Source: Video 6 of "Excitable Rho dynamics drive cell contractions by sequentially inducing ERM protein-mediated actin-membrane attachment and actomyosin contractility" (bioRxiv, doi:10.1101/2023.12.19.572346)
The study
The authors film single, sparsely plated human endothelial cells (HT-HUVEC, hTERT-immortalized umbilical vein cells) on collagen-coated glass. With no directional cue, the cells move randomly and their edges go through cycles of protrusion and retraction. Fluorescent reporters are used to ask how Rho-family GTPases and their effectors relate to these edge movements.

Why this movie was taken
It is one of a set filmed in the same way with different FRET activity probes for Rac, Cdc42 and Rho. This cell stably expresses RhoA2G, a RhoA-based probe; no drug treatment is mentioned. Left panel ("Localization", grey): where the probe is. Right panel ("Activity"): FRET/CFP ratio inside the segmented cell, colour scale 0.7 to 1.3, blue low to yellow high; black is masked background. Part of another cell is visible at the top edge. Images were taken every 25 s for about 62 min, with the clock printed in minutes. Scale bar 20 µm.

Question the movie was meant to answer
Where and when does the Rho activity signal change in the cell, and how does it relate to local movements of the cell edge?

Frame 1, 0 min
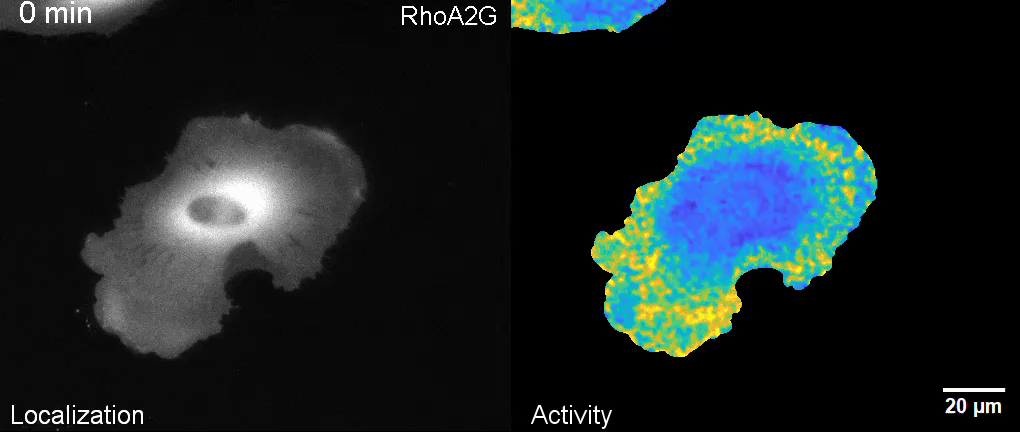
This endothelial cell, lying apart from its neighbours on collagen, has no cue telling it where to go, so its direction depends on which edge regions push and which pull back. Actin polymerization, promoted by Rac and Cdc42, drives protrusion. RhoA, loaded with GTP by GEFs and switched off by GAPs, acts through ROCK and myosin II to contract and retract the edge, and through formins to build actin. In fibroblasts RhoA has also been found active at protruding edges [PMC4766498], so its role here is open. RhoA2G raises its FRET ratio when its RhoA binds GTP, and the movie asks whether that rise precedes, accompanies or follows edge movement.

At the start the cell is spread into several lobes without one clear front. Probe is brightest around the nucleus, mostly because the cell is thick there, and the ratio is lowest there. That may reflect a largely inactive cytosolic pool, but thickness alone could also produce part of this centre-to-edge gradient, so changes over time will tell more than the resting pattern. Activity is higher in the thin periphery, in patches, including along the ragged margins and near the deep concave notch. The broad, smooth lobe farthest from the nucleus has a low-ratio rim on part of its edge with a more active band behind it, perhaps a fresh protrusion; a probe-bright line, probably a ruffle, overlaps part of that rim. One frame cannot show which edges are moving.

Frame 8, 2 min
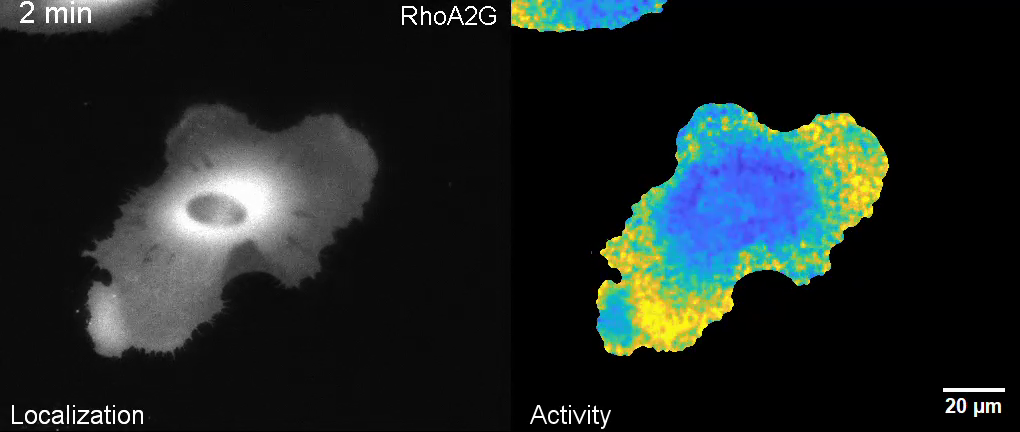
The cell is now sorting its edge into advancing and withdrawing regions, each with a different RhoA history. The lobe nearest the neighbouring cell begins to push outward, and its initially high ratio falls, most clearly along the new margin, as expected if RhoA is turned off while Rac-driven actin assembly extends the edge. The broad, smooth lobe beside it was indeed protruding, as suspected, and gains about 4 µm, up to 6 µm at its far corner, but its low-ratio rim disappears and RhoA activity rises throughout while it is still creeping forward. The ruffle on that rim fades as well, yet the rise reaches deep into the lobe, where the probe does not dim, so thinning alone does not explain it. RhoA activation therefore need not wait for retraction; it may be stabilizing the older protrusion through formins or loading it for later contraction.

At the opposite end, the lobe beyond the notch becomes strongly active as its margin draws in modestly and turns spiky, probably leaving retraction fibres under ROCK–myosin tension. A small probe-rich tip there keeps a low-ratio interior and bulges outward, separated by a deepening cleft from the active flank that is pulling back.

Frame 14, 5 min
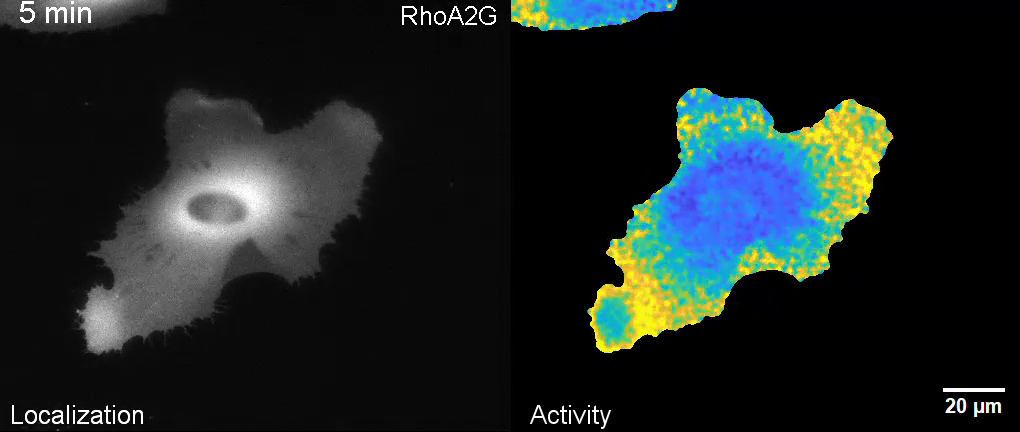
The cell now shows contraction following RhoA activation in the broad lobe. RhoA rose there while the margin was still creeping forward. Now its outer flank, where the ratio is highest, flattens, draws in by about 2–3 µm and roughens. The far corner still pushes out despite a high ratio, so active RhoA does not itself stop protrusion. ROCK–myosin tension probably needs time to build and wins first along the flank.

The lobe nearest the neighbour advances about 5 µm and widens. RhoA stays low mainly in a band at its tip, while patchy activity returns behind it, as the broad lobe showed at the start. The probe-bright line near this edge is probably a ruffle.

Beyond the notch, the strongly active margin retracts further, by about 5 µm, leaving fine fibres still attached. The adjoining tip gains an active rim around its low centre. That centre is probe-rich, so probably thick, with inactive cytosolic probe diluting the signal.

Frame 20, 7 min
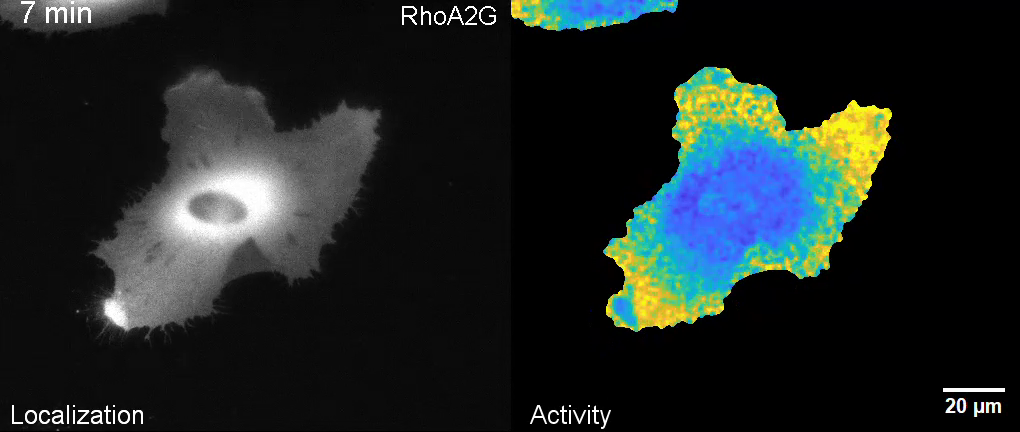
The cell is now polarizing: one lobe extends while the opposite end is hauled in. The lobe nearest the neighbour advances about 7 µm and widens. RhoA remains lowest in a thin band at its leading margin, while the patches behind merge into a broad active zone. Actin assembly at the tip is probably being followed by RhoA reactivation in older lamella, perhaps building contractile bundles there.

The broad lobe's far corner gains a last 2–3 µm and then stalls at about 6.5 min. Its rounded margin sharpens into spikes as RhoA activity concentrates there, so high activity preceded the loss of protrusion by minutes, consistent with slowly building tension.

Beyond the notch, the small tip collapses by about 8 µm, fastest in the last minute, leaving retraction fibres. Its probe brightens as it compacts, so the low ratio there may reflect thickness, not RhoA shutting off. The adjoining flank, which drew in earlier, now moves less than 1 µm while its activity slowly declines. Here RhoA activity fades once the pulling is done.

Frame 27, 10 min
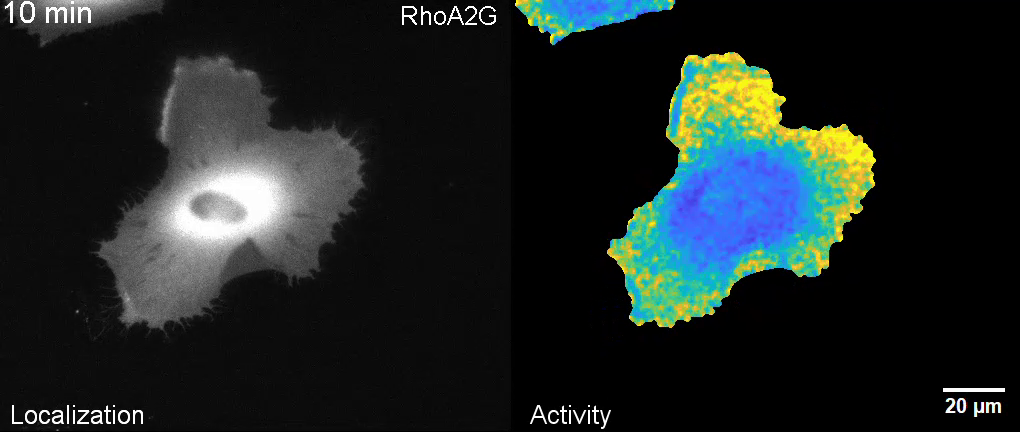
The broad lobe now gives way at its far corner, which stayed strongly RhoA-active and barely moved for over a minute, then snapped back by about 10 µm within roughly a minute, leaving spikes that are probably retraction fibres. RhoA activity did not visibly jump first, so the trigger was probably adhesion failure under ROCK–myosin tension already built up. The new rounded margin stays active.

The lobe nearest the neighbour still advances about 5 µm, but its RhoA activity climbs throughout and reaches most of the tip, repeating the broad lobe's earlier rise during protrusion. The low-ratio rim shifts to the flank facing away from the broad lobe. It coincides with a probe-bright line, probably a ruffle, so thickness or motion may contribute to the low ratio.

Beyond the notch, the collapsed tip's probe-rich knot is absorbed and its low-ratio spot disappears, supporting the thickness explanation. RhoA activity falls across this lobe as its retraction slows, so contraction has shifted to the broad lobe.

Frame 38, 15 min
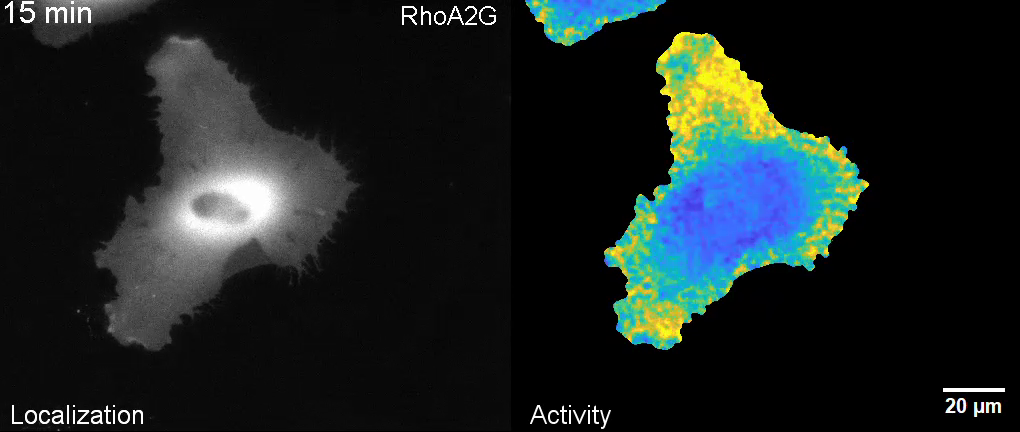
The former rear has switched from retraction to protrusion. The lobe beyond the notch, where RhoA activity had fallen as pulling slowed, first pushes out small bulges at about 13 min. They merge into a rounded tip that has gained about 7 µm, probably by renewed Rac-driven actin assembly once tension eased. Patchy RhoA activity then builds modestly within this tip while it is still advancing, as in the other two lobes. With opposite ends now extending, the polarity I inferred at 7 min was only transient.

The lobe nearest the neighbour also gains about 7 µm but becomes narrower. RhoA activity is highest along its flank toward the broad lobe, which draws in by about 6 µm, while its less active opposite corner pushes outward. The probe-bright line and its low-ratio band disappear together, strengthening the ruffle explanation.

In the broad lobe, RhoA activity declines as the margin keeps drawing in, by about 4 µm at its outer side and up to 7 µm toward the lobe nearest the neighbour, so slow retraction again outlasts peak activity.

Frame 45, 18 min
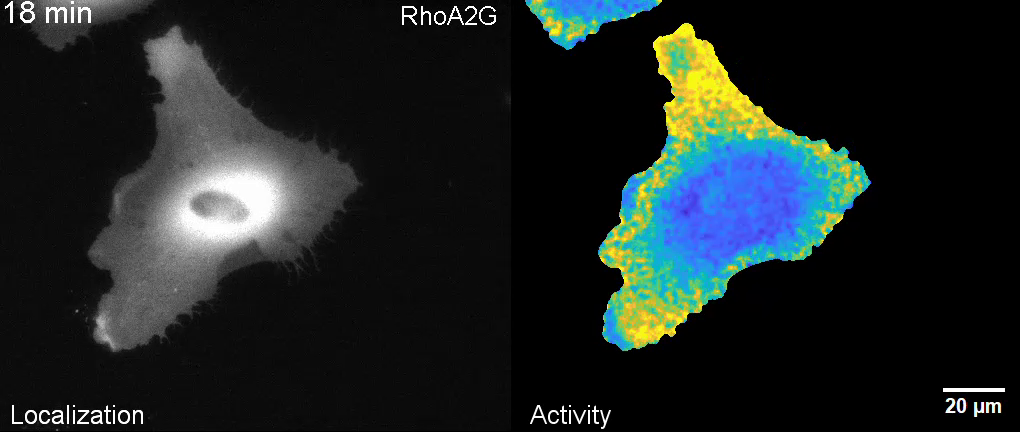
The cell now opens a new protruding front along the flank beside the nucleus, between the lobe nearest the neighbour and the one beyond the notch. A small bulge forms there at about 15–16 min and widens outward by roughly 7 µm. RhoA is mixed in it at first; a low-ratio rim then forms with a more active band behind. A probe-bright line overlaps part of this rim, so a ruffle could contribute to the low ratio. The adjacent spiky corner rounds out and advances a little, but stays RhoA-active.

The lobe beyond the notch extends about 4 µm at its outer corner, where a similar bright, low-ratio edge flickers before settling, while RhoA activity spreads behind it.

The lobe nearest the neighbour remains the most active and narrows further as its flank toward the broad lobe draws in by about 5 µm, probably under ROCK–myosin tension. Its tip nevertheless creeps forward, so contraction and extension coexist within one RhoA-active lobe. The tip of the less active broad lobe barely moves, but its notch-side corner slides back about 4–5 µm, opening out the notch. RhoA activity there is only moderate and falling, so this slow withdrawal has no local RhoA rise before it.

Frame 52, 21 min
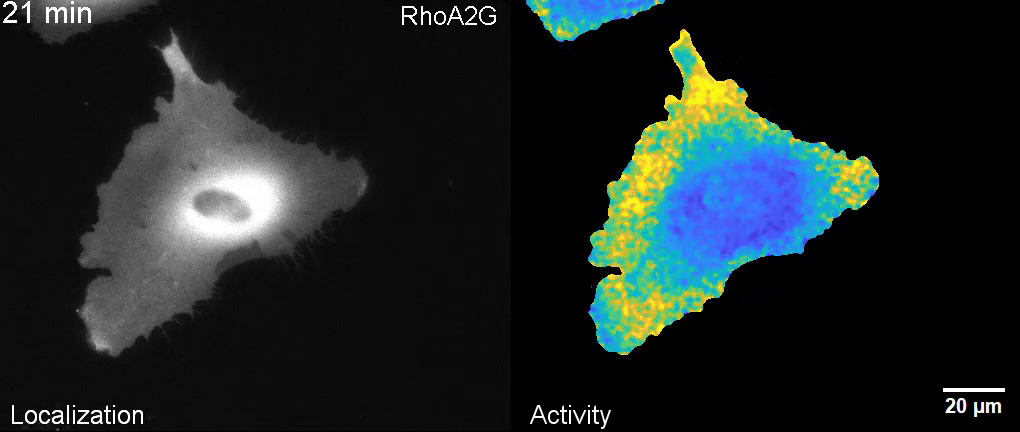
The lobe nearest the neighbour is turning from a front into a retracting tail. Its end stays almost in place, probably still anchored, while its sides close in, gradually and then faster after about 20 min, shrinking it to a stalk about 5 µm wide. RhoA had been high here for minutes, again fitting delayed ROCK–myosin contraction. Activity stays highest at the stalk's base; the lower ratio inside coincides with brighter probe, so may reflect thickness.

The flank beside the nucleus keeps protruding, advancing about 5 µm and up to 10 µm as it fills the concavity beside the stalk. Its low-ratio rim breaks up within about a minute, and RhoA activity builds into a broad band while the edge still advances. This repeats the earlier lobes' sequence.

The broad lobe's corner rounds out by about 3 µm, and RhoA rises as it does so, with no visible delay. Beyond the notch, the tip gains about 4 µm with RhoA still low at its margin and active behind.

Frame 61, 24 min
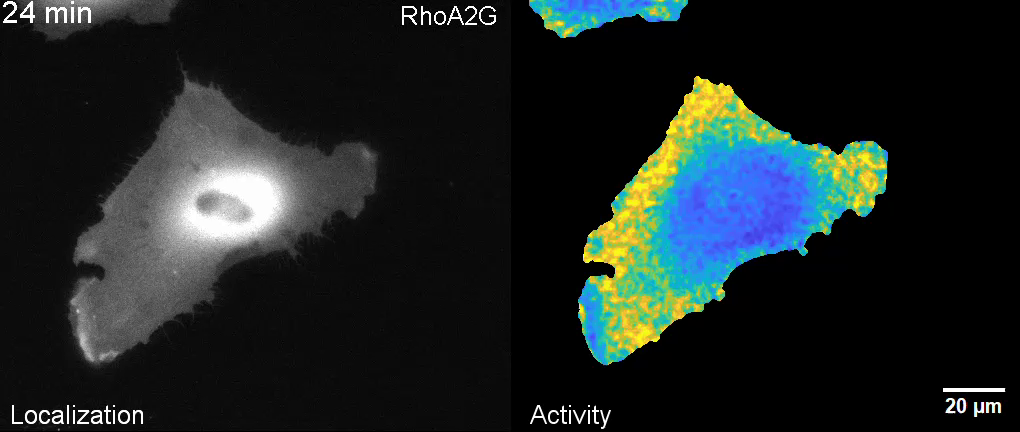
The anchored tail now releases and is absorbed into the cell body. Its tip barely moves at first, then recoils about 11 µm in under two minutes and slows, leaving a thin retraction fibre. RhoA was already high at the stalk's base and did not visibly surge first, again suggesting that adhesions failed under existing ROCK–myosin tension. The stalk's low-ratio, probe-rich interior vanishes as it merges, supporting the thickness explanation.

The flank beside the nucleus switches from protrusion to contraction. RhoA intensifies into a continuous band while much of the margin holds still for over a minute; from about 23 min the margin straightens and draws in by 5–8 µm. RhoA activation thus preceded retraction here. The corner beside the cleft still creeps outward.

Beyond the notch, the tip gains about 4 µm behind a persistent low-RhoA margin, though probe-bright ruffles overlap it. The broad lobe's corner fans out to roughly 24 µm wide while RhoA-active, so protrusion tolerates active RhoA there too.

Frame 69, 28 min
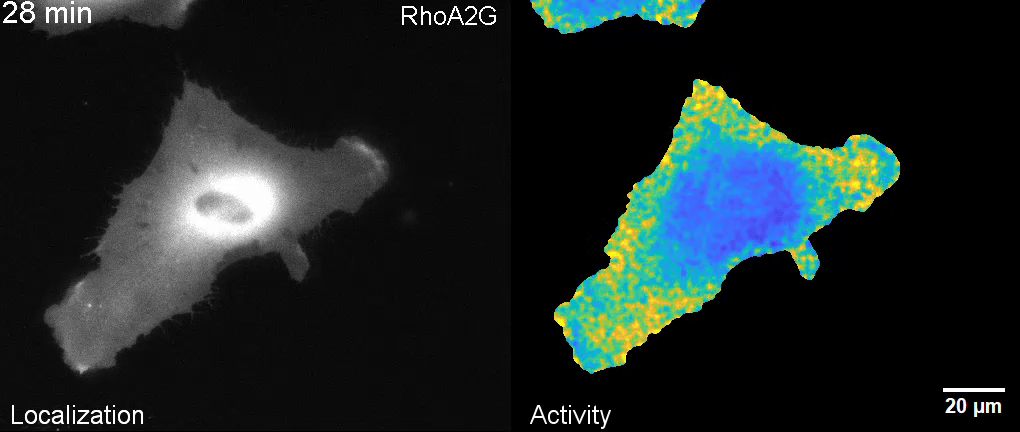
The flank beside the nucleus keeps contracting as its RhoA band narrows and breaks into patches. Its corner by the cleft, which was still creeping outward, stays highly active and almost still, then draws in by about 7 µm, mostly after 26 min. RhoA again precedes retraction and fades as it proceeds, presumably leaving ROCK–myosin tension to finish the pull. The cleft opens into a shallow step.

The lobe beyond the notch pushes its outer side forward by about 7–8 µm. Its low-RhoA margin persists until about 26 min, then breaks up as activity spreads toward the tip during continued advance, the sequence seen in earlier lobes. The bright ruffles fade too, so thinning could contribute to this rise.

The broad lobe's corner advances about 4 µm, with a ruffling, low-ratio rim. On the concave margin between these lobes, a small bud grows into a finger about 9 µm long, with RhoA activity becoming patchy along it. It may be following an old retraction fibre.

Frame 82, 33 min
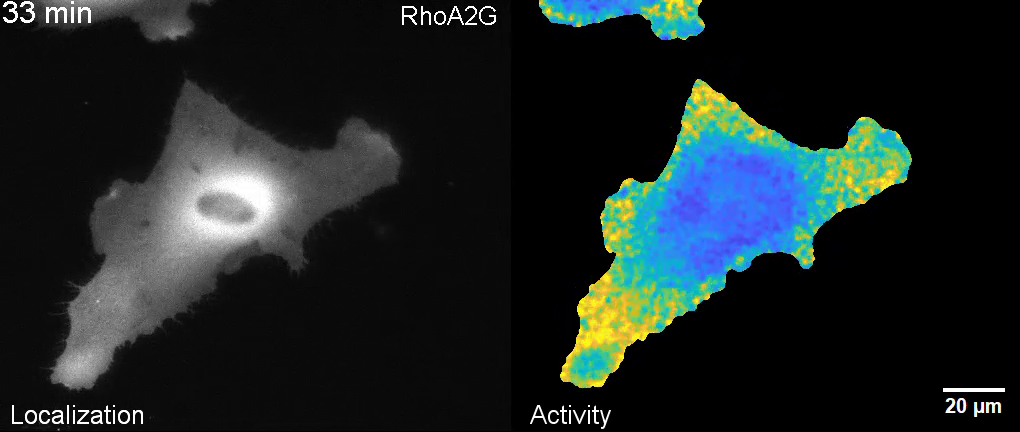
The cell is now turning its long lobe, the one pointing away from the neighbouring cell, from a spreading end into a contracting arm. RhoA activity replaces the low-ratio rim on the lobe's outer side by about 29 min, then intensifies through most of it by 30–32 min. That side draws in only slightly at first. It pulls back faster after about 32 min, by up to 8 µm at the shoulder, leaving retraction fibres, so RhoA again leads contraction by minutes. The tip still creeps forward about 5 µm; its low-ratio island is increasingly probe-bright, so thickness may contribute.

Beside the nucleus, on the flank opposite the finger, RhoA activity wanes as a new bud pushes out from about 30 min, then rebuilds while the bud advances roughly 7 µm.

The lobe across the finger from the long one advances 4–6 µm. Low ratio tracks its flickering ruffles, and patchy activity nears the edge as they fade. The finger stops growing and shortens by about 4 µm into a broad-based spike, so that protrusion was not sustained.

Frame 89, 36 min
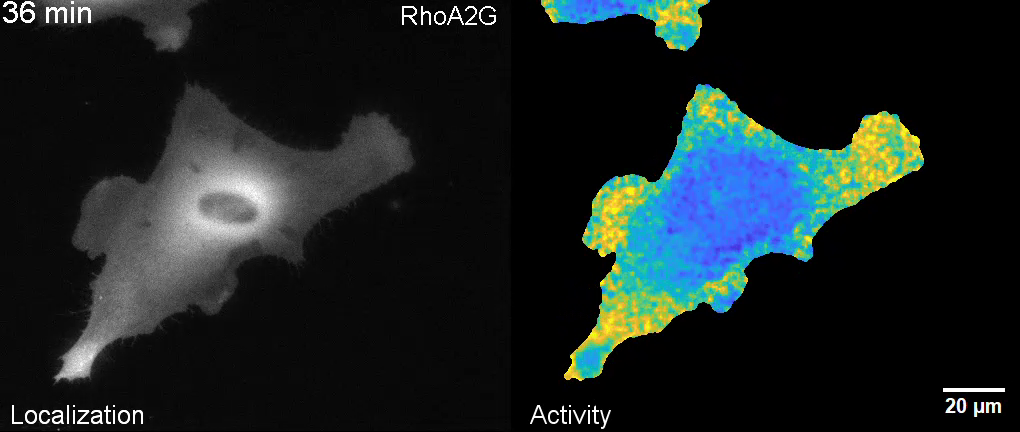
The long lobe is now becoming an anchored tail, as the lobe nearest the neighbour did around 21 min. Its end hardly moves while both sides close in, by up to about 7 µm at the shoulder, leaving a stalk roughly 8 µm wide. RhoA activity was strongest before and early in this narrowing, then weakens through the arm as it continues, so contraction again outlasts peak activity. The stalk's interior brightens in probe and falls in ratio as it compacts, so thickness probably contributes.

Meanwhile, the cell starts a new protrusion on the concave margin between this arm and the shrinking finger. After a small, unsteady bump, a bud spreads from about 35 min and gains 6–7 µm. RhoA is low at its outer edge and active behind, though a ruffle overlaps part of that edge.

The bud beside the nucleus advances about 6 µm and the broad lobe about 4 µm, while RhoA activity builds through both. The broad lobe's ruffles fade too, so thinning may add to its rise. RhoA activation therefore accompanies continued protrusion here, before any retraction.

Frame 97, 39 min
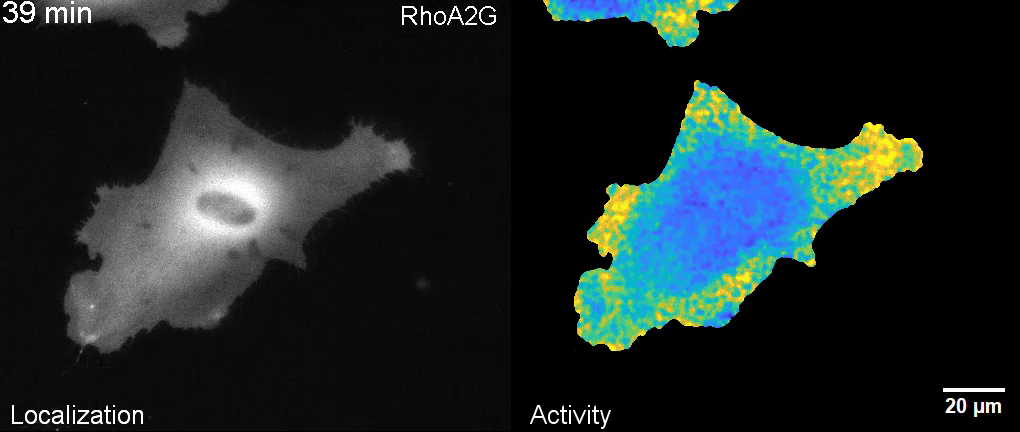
The anchored arm now gives up its hold, and its base turns back to spreading. Its tip draws in about 13 µm over roughly three minutes, at a fairly even 4–5 µm per minute and more slowly than the earlier recoils, as its narrow, probe-rich interior merges into the cell, leaving a trailing fibre. RhoA activity in the arm falls beforehand rather than surging, which fits a gradual loss of adhesion under existing ROCK–myosin tension. As activity falls, the arm's side bulges out from about 38 min and gains up to 8 µm as a smooth, rounded lobe, the same protrusion after RhoA decline seen here at 15 min.

The bud beside the nucleus and the broad lobe go the other way. Both were highly RhoA-active while still advancing; now their margins turn spiky and draw in by about 5 µm, mainly on one side of each, with activity still high. RhoA again leads retraction.

The newest bud, on the concave margin, widens and advances about 5 µm. RhoA activity spreads behind its low-ratio rim, which shrinks to a small patch as the overlapping ruffle fades, so thinning may contribute.

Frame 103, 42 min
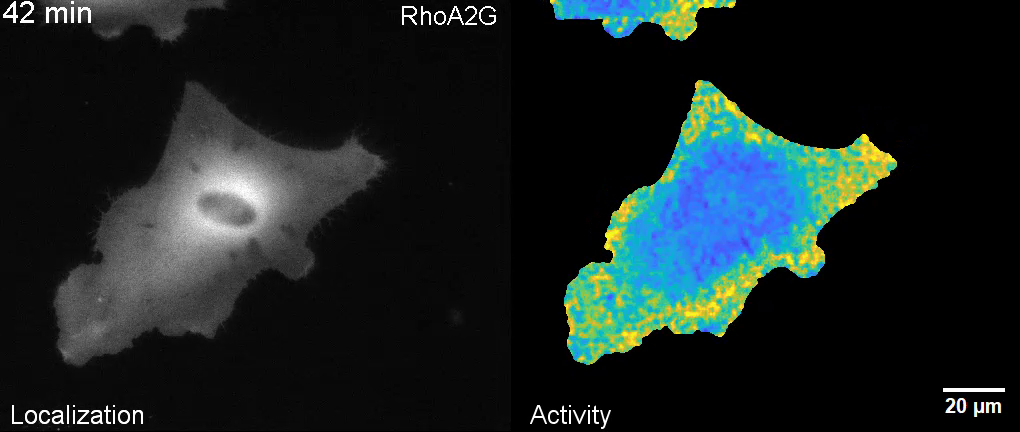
The broad lobe and the flank beside the nucleus now carry out the contraction for which RhoA had been active. The broad lobe's tip holds for about half a minute, then draws in by about 8 µm, fastest at about 41 min, leaving spikes. The flank retracts about 5 µm more steadily. RhoA activity shrinks to a thin strip on the flank as it pulls in, but in the lobe it is only slightly lower by the end, so here high activity persists through the fast retraction instead of fading first.

On the opposite side, the cell is spreading. The former finger, which I described as unsustained, resumes growth as a rounded bud, widening and gaining about 4 µm. Its tip is first low in RhoA, then patches of activity appear within it. The re-spread arm advances about 6 µm over ground its trailing fibre had occupied, with patchy activity throughout.

The bud between them gains only about 3 µm. Its low-ratio rim widens as a bright ruffle forms and shrinks as it fades, so ruffle thickness or motion probably contributes to it.

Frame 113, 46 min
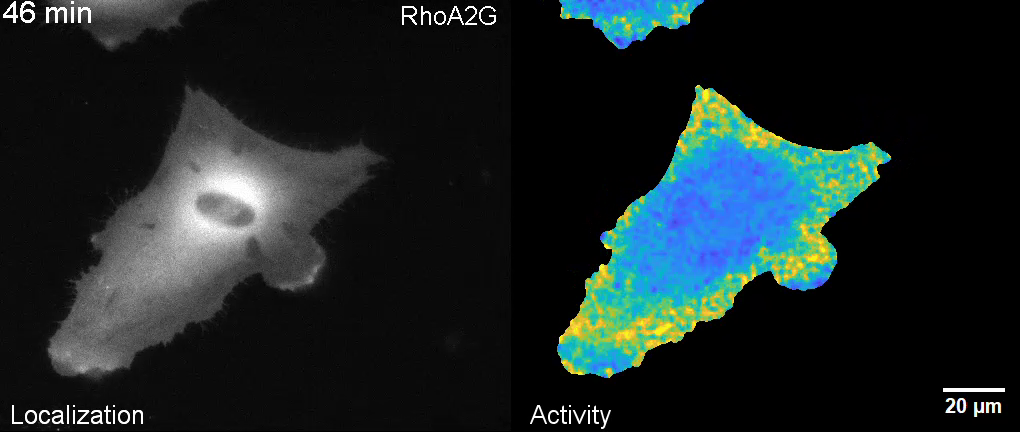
The arm pointing away from the neighbouring cell is now splitting into two zones, with a contracting shoulder and an advancing tip. The shoulder edges outward slightly until about 44 min as RhoA activity builds there. It then draws in by about 6–8 µm, fastest after 45 min, so RhoA again leads retraction by a minute or more. The tip does the opposite, gaining 4–5 µm while its ratio falls. Bright ruffles overlap part of this low-ratio cap, but activity stays strong just behind it.

The bud on the concave margin has ended its protrusion. Its low-ratio rim goes by about 43 min, then its corner pulls in about 6 µm and the margin turns spiky along a strongly active band, probably under ROCK–myosin tension.

The former finger swells into a rounded lobe, gaining about 5 µm, with a ruffling low-ratio rim and renewed RhoA activity behind.

Beside the nucleus, the flank keeps retracting as its active strip fades, leaving a small low-ratio knob. The broad lobe draws in a last 3 µm by about 44 min and then holds. Its RhoA activity drops only now, as its retraction finishes.

